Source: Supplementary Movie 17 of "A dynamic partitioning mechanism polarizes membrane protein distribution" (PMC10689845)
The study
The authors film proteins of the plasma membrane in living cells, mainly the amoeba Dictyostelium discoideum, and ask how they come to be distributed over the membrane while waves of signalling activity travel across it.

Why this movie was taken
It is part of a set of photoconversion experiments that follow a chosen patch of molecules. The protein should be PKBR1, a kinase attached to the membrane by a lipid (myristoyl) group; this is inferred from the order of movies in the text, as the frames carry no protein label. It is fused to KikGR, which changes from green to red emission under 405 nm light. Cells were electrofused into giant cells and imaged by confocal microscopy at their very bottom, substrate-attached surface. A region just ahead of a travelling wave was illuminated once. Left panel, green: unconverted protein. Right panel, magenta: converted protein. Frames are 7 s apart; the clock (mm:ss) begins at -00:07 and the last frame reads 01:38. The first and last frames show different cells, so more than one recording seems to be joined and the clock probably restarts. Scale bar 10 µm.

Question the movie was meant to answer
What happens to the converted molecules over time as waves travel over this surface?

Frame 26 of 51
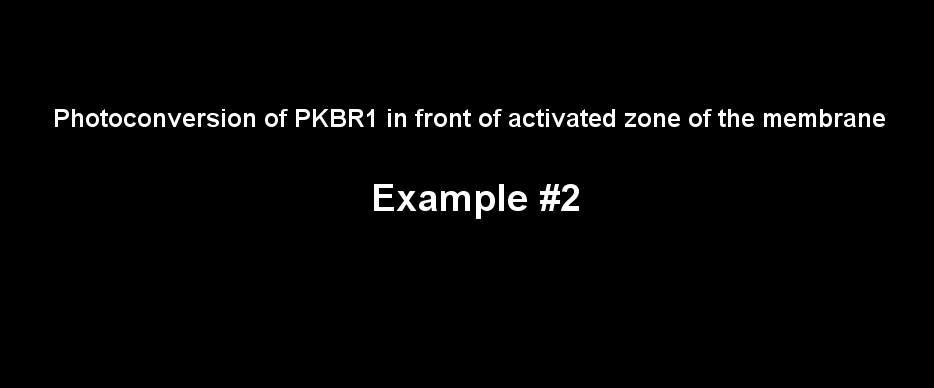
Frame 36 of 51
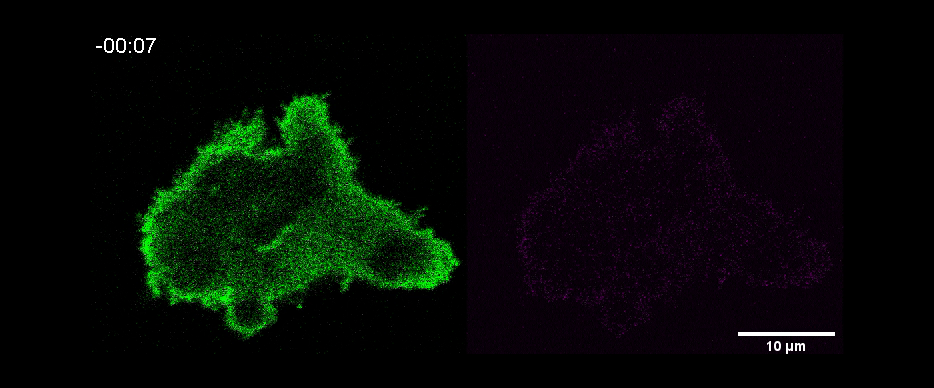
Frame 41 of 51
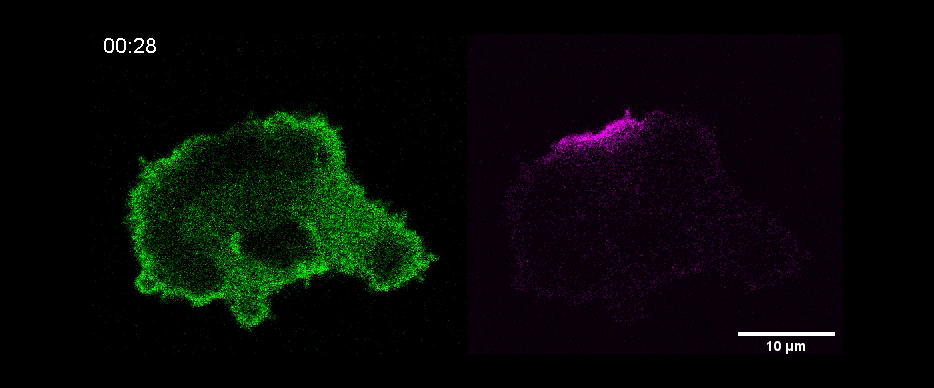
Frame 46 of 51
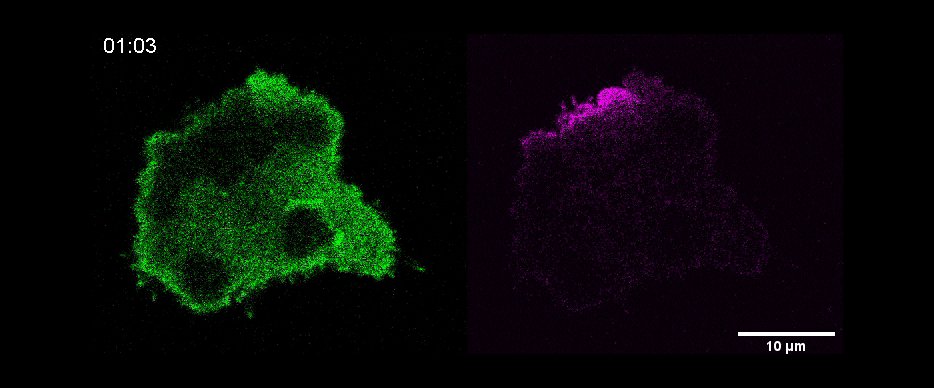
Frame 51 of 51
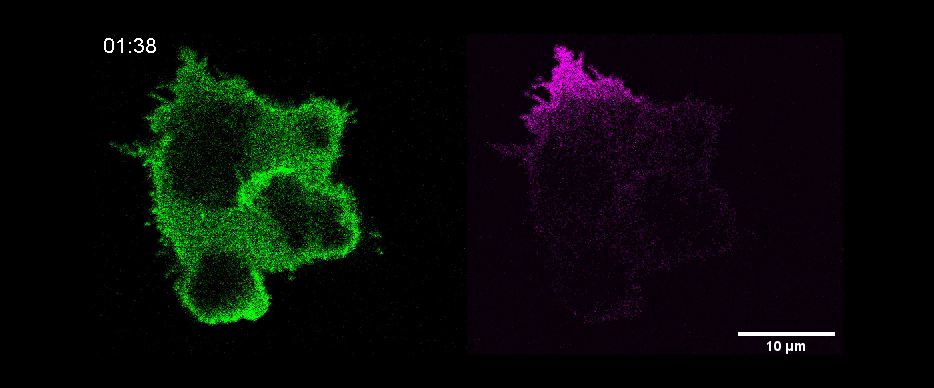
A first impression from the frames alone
PKBR1 piles up in a narrow crescent that switches sides when the zone changes its direction of growth. Seen: the zone border is only mildly dense at 56-63 s. A crescent about 1.5-2 µm wide (by eye) then appears on the zone's outward (right) side at 70-77 s and relaxes by 84 s. By 98 s a new crescent lies on the opposite, inward side as the zone spreads there. At 70 s ordinary-density basal membrane lies between the crescent and the cell margin, so edge-on side membrane is a poor explanation. Inference: an advancing front may push PKBR1 ahead faster than diffusion relaxes the pile-up, making the crescent a transient marker of wave velocity. Simple two-state partitioning would give low and high plateaus; a peak above the resting level needs fast displacement, a special border domain or a membrane fold. This peak is a direct signature that could separate lateral shuttling from release and rebinding.

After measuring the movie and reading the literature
Membrane kinase brightens ahead of one moving zone
In one fused amoeba, a membrane-anchored kinase brightens on whichever side of one signalling zone is advancing; the source paper already notes slight build-up ahead of waves and simulates it, and a membrane fold could add to the brightness.

Two things limit this report: no membrane dye or z-stack exists for this cell, so folding is untested, and Supplementary Fig. 10, with further photoconverted cells, was read only as a legend.

The claim rests on one zone in one cell, with two crescent episodes. A zone depleted of PKBR1 enters the right lobe and changes its direction of growth, and a bright crescent accompanies the advancing side. At 70 s the right-hand rim reaches 239 display units against 135 farther out, in a sector that advanced 1.08 µm in one frame; at 84 s that side has stalled and the rim is 160. The upper-left rim rises from 68 at 56 s to 188-192 at 91-98 s as the zone grows that way. Excess follows local advance (rho 0.77, 59 sectors), and the ratio version is positive in 7 of 7 frame intervals; the raw peak in 6 of 7. The wording needs softening: a rim exists partly at 56-63 s, and it swings round the top rather than jumping. At 70 s it is well separated from the cell margin.

The interpretation is partly right. A peak needs neither a special domain nor unusual speed: a minimal partition-plus-diffusion model gives maxima of 1.4-1.66. The measured crescent is somewhat stronger. Against local levels the first crescent fits what was displaced; against the cell-wide level it is about twice too large, and the second is too large on either baseline. Lobe retraction, squeezing between zones, or a fold could supply the rest. cAR1, described as uniform, shows transient bands inside or between PIP3 zones and in indented back regions, and a smaller rise at advancing borders (0.94 to 1.04, against 0.95 to 1.13 for PKBR1 in Movie 1).

Repetition is poor. Movie 1 has a weak trend, Gbetagamma a trend without a peak, Example 1 no peak and PKBR1N150 nothing. The tile method is insensitive, so these negatives are weak, but they do not support a general rule.

The source paper had the core already: simulated lipid-anchored protein accumulates just ahead of advancing waves, 'like experimental observations' (Fig. 6c, d). In what I read it does not measure individual borders, side switching or dependence on advance. A sharp PIP2 rise ahead of expanding waves and Min waves that sweep anchored proteins are related. The crescent is a vivid single-zone example of an effect the authors describe and model; its cause remains inferred.

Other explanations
1. Membrane fold, ruffle or raised lip at the border (about 25% as main cause). For: a near two-fold peak is what extra membrane would give; cAR1, which the paper calls uniform, shows a short-lived dark band inside or between PIP3 zones at frames 4-5 of Movie 6 and strong bands in indented back regions at frames 72-74, and has a smaller trend of the same sign. Against: the PKBR1 crescent is broader and smoother by eye. Untested without a membrane dye.
2. Compression of back membrane between the zone and the retracting lobe, or between two zones (about 20% as main cause, likely a contributor). For: the lobe margin moves in, the far level in the lobe rises from 117 to 167, and the inward crescent lies between two dark zones. Against: the peak still exceeds the local level.
3. Edge-on side membrane: unlikely. At 70 s the peak is 1.25 µm from the zone and the margin 3.8 µm away; at 91-98 s the crescent is about 10-12 µm from the margin. It may contribute at 77-84 s on the right.
4. Noise, splice, bleaching or saturation: rejected.
5. A border domain that binds PKBR1, for example through PIP2, which rises sharply ahead of expanding waves: about 5%, untested.

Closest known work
Nearest: PMC10689845 (source, opened): same protein and waves; states slight accumulation just ahead of advancing waves and simulates it. Left as new: only the border-by-border measurement in one zone, its change of side, and its association with local advance.
PMC3199247 (opened at passages): sharp increase of a PIP2 label in front of an expanding Dictyostelium actin wave; external over inner level 1.29-fold for expanding and 1.72-fold behind retracting waves. Differs: lipid sensor, and stronger contrast at retracting waves.
PMC6158289 (opened at passages): MinDE waves act as a propagating diffusion barrier that sweeps permanently anchored proteins, which amass where waves collide. Differs: reconstituted bacterial system.
PMC7614961 (opened at passages): PIP3 domains shape macropinocytic cups with lips, basal waves regarded as frustrated macropinosomes; bears on the fold rival.

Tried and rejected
A loose-mask border-tile analysis gave spurious ratios above 10 in Movie 1; repeated with a stricter single-cell mask. In Movie 6 the two masks disagree (rho 0.02 and 0.22). Pixel sizes for Movies 1 and 4 are approximate. The tile method only weakly recovers the crescent in Movie 17 Example 2 itself (ratio 1.07 in its fastest bin, n=6), so weak or null results elsewhere are limited evidence of absence. The magenta channel was checked, but signal away from the converted patch is too faint to test the crescent.

